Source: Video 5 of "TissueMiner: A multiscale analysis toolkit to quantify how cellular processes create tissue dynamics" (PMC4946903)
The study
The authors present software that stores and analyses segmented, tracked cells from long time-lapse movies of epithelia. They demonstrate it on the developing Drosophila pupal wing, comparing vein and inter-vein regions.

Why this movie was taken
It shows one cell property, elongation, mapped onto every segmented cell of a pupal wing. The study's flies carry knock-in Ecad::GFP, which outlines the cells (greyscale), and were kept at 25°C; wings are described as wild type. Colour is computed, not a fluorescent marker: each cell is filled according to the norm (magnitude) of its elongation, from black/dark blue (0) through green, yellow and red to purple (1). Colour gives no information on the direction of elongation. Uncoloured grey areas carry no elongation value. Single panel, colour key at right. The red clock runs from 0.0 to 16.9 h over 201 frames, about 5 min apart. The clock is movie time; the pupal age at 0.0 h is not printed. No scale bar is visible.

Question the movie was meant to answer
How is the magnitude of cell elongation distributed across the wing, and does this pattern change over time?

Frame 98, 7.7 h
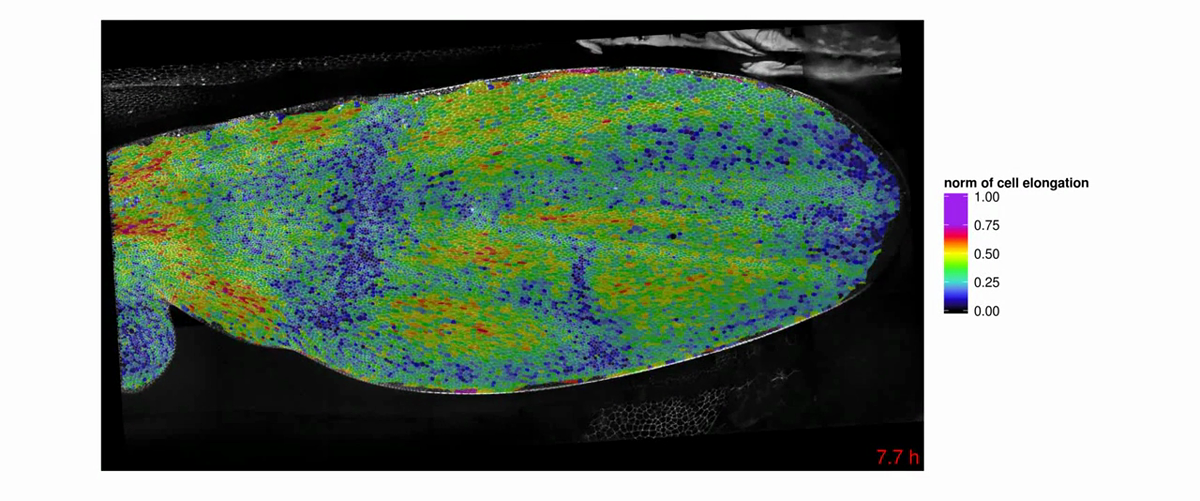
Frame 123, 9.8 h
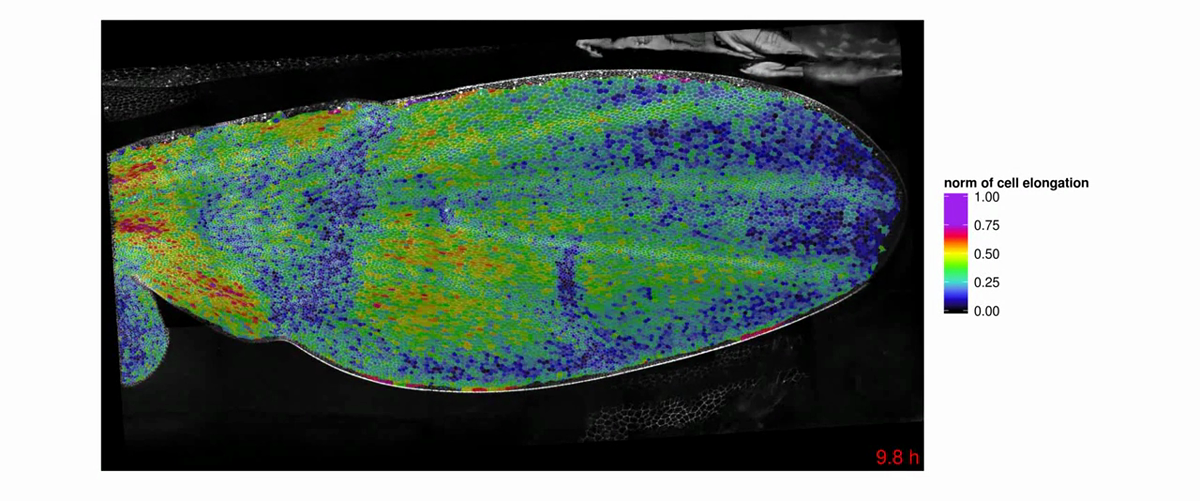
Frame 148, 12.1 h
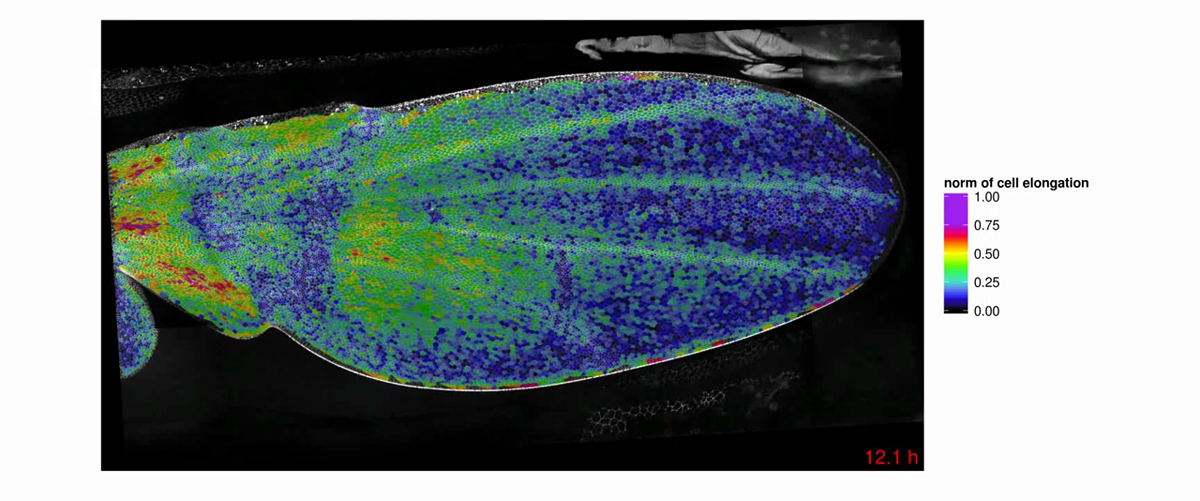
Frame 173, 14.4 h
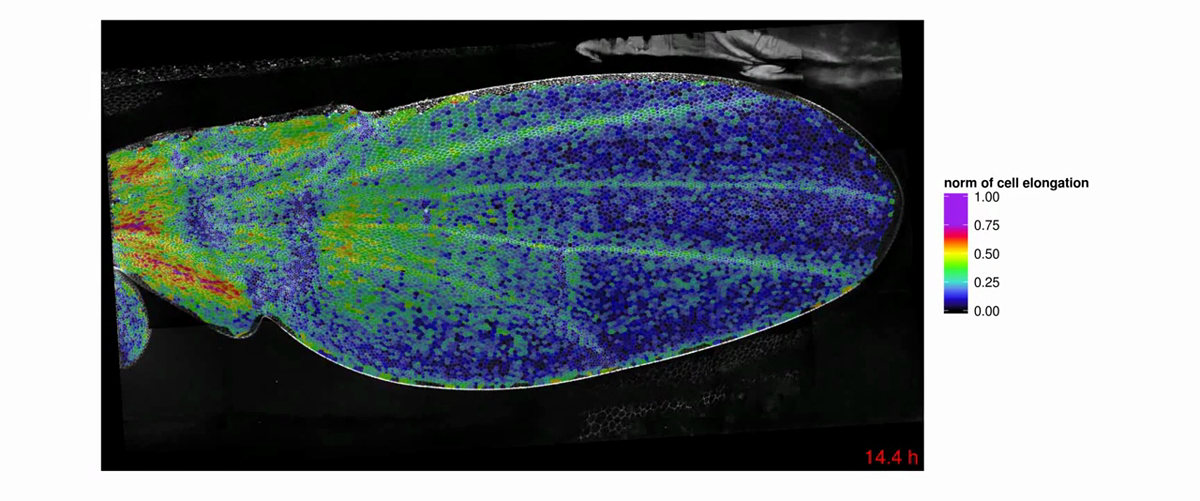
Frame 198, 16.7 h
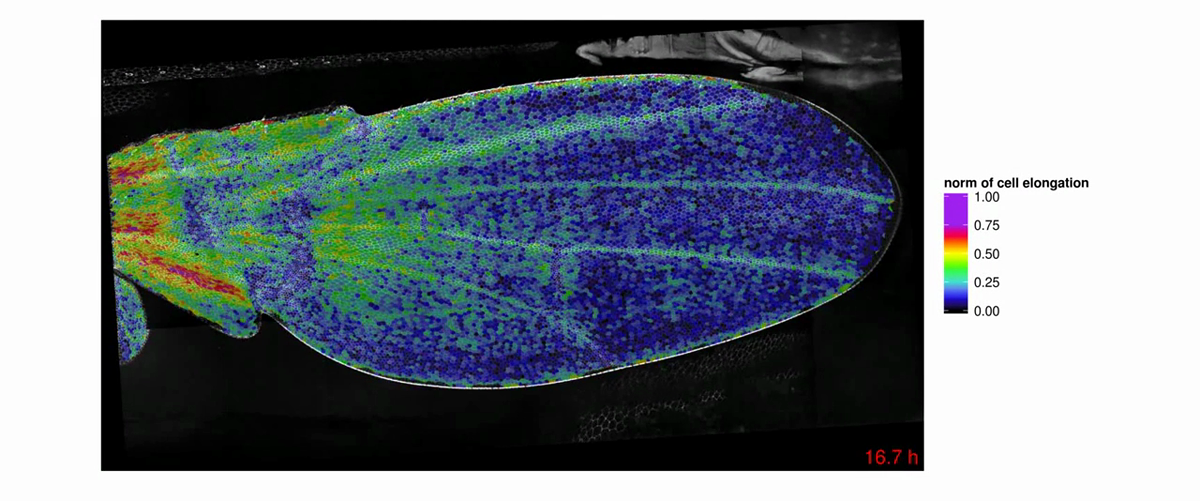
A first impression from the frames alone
A second, curved belt of weakly elongated cells forms inside the hinge. The close-ups show a curved belt of low-elongation cells hugging the distal edge of the stretched hinge. It is faint at about 7.3 h, clear by about 9 h and still present at 16.9 h. A moderately elongated island separates it from the straighter hinge-blade band. The notes describe only the straighter band. The hinge therefore ends as alternating high, low, intermediate and low zones rather than a simple gradient. A line of large low-elongation cells borders the stretched anterior hinge at about 2.7-3.1 h and might be a precursor, but that link is a guess. The belt could be a fold, a fate boundary, or a zone compressed between contracting and pulled tissue. Tilt of the sheet at a fold could distort apparent shape in the projection.

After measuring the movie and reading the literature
Second low-elongation belt in the contracting hinge
In one fly wing, a short transverse belt of cells in the contracting hinge first stretched and then lost that stretch while the tissue there shortened more than its neighbours, but without depth images it is unknown how much of this is a real shape change and how much is a crease seen in a flat projection.

The pupal wing hinge contracts and pulls on the blade. The first reader saw a second belt of weakly elongated cells inside it. In this one wing it is real. Tracked tissue is more than 0.03 below both flanks in 25 of 28 sampled frames from 93 to 201, and in all 15 rows in 11 of 11 sampled frames from 121. At frame 81 it is not distinct, so it emerges around frames 105-121. Its proximal edge is sharp, its distal edge gradual, and its curve was judged by eye.

These cells were not simply spared. They rose from 0.18 to 0.29 by frame 81 and fell to 0.21, close to the starting level of the wing. The proximal hinge stayed at 0.36 and the island near 0.30.

The authors' own lineage-tracked stripes give the strongest new evidence. Between frames 81 and 201, three of three stripe intervals at the belt shrank along PD to 0.30-0.54, while three of three on its sides kept 0.82-0.88. The hinge-blade band, also weakly elongated, shrank to 0.54. The hinge therefore shortens unevenly in projection. The steepest shortening is slightly distal to the elongation minimum, and shortening does not by itself fix elongation.

The cause is untested. A dark groove and bright ridge cross the belt in the last grey frame, which suggests a crease; tilt would shorten and round projected cells, a known distortion. Two measurements go against tilt as the whole answer: the dark line drifts across the tracked tissue, and the stripe shortening is larger than the decoded cell-area loss (x0.62, approximate). That area loss is not specific either, because it also occurs just distally (x0.70) and in the hinge-blade band (x0.71), where elongation did not fall. I give substantial tilt 0.5, mainly in-plane change 0.4 and segmentation error 0.1; the 2015 paper warns that some hinge cells were hard to track. My flow tracking agrees with the stripes in the belt (139 of 150 points) but is poor just distal to it (108 of 150). The suggested precursor overlaps the belt only at one end.

The source paper draws the belt in Figure 2B' and the narrowed stripes in Figure 1D'. I found no passage discussing either, and its plots cover the blade, veins and inter-veins. Related papers average over the hinge. All opened movies appear to be the same wing, so repetition is unknown. Surface-corrected shapes in several wings would decide between a crease and true relaxation.

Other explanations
1. Mainly in-plane PD constriction, rearrangement or relaxation (about 0.4). For: shortening begins before the belt is distinct and exceeds the cell-area loss. Against: proximal tissue also shortens (x0.82) yet stays at 0.36, so shortening alone does not predict the level; no neighbour-exchange measurement.
2. Segmentation error in tiny cells (about 0.1). For: the 2015 paper says some hinge cells were too small and elongated to track consistently. Against: 15 of 15 rows, 11 of 11 sampled frames from 121.
3. Fate boundary: possible upstream cause, compatible with all of these, untested.
4. Drift, splice or display artefact (<0.03): one display dip at frame 101 only.
Precursor at 2.7-3.1 h: back-tracked belt points overlap that dark line only at the anterior end, judged by eye; not established.

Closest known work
Nearest opened: PMC4946903 itself. Same wing; belt drawn in Fig 2B' and stripe narrowing in Fig 1D'; neither is discussed in the passages found. Left as new: the measured rise and fall of the belt's elongation and its match to a zone of concentrated shortening, in one wing.
PMC4574473 (opened, passages): hinge contraction, hinge-average shear and elongation, Dumpy links from part of the hinge to cuticle, hinge modelled as one rectangle; no belt found.
PMC10843330 (opened, passages): hinge-average shear split into elongation and rearrangement; no pattern inside the hinge found.
PMC7617321 (opened, passages): effects of hinge contraction on blade cells.
PMC8254216 (opened, passages): projection of sloped epithelia distorts area, eccentricity and orientation; DeProj can correct TissueMiner output; other tissues.
PMC3669132 (not opened, search abstract): disc folds and hinge patterning.

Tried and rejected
Cell counting in grey frames: cells about 3-4 px wide, unusable. NCC tracking: too slow, replaced. First belt mask: too broad. Local affine PD/AP stretches: superseded by stripe widths because the flow disagrees with them in the island. Early decoded areas: colour key decodes poorly. A fold fixed to the belt cells: not supported by the drifting dark line. Searches found no paper describing this belt.

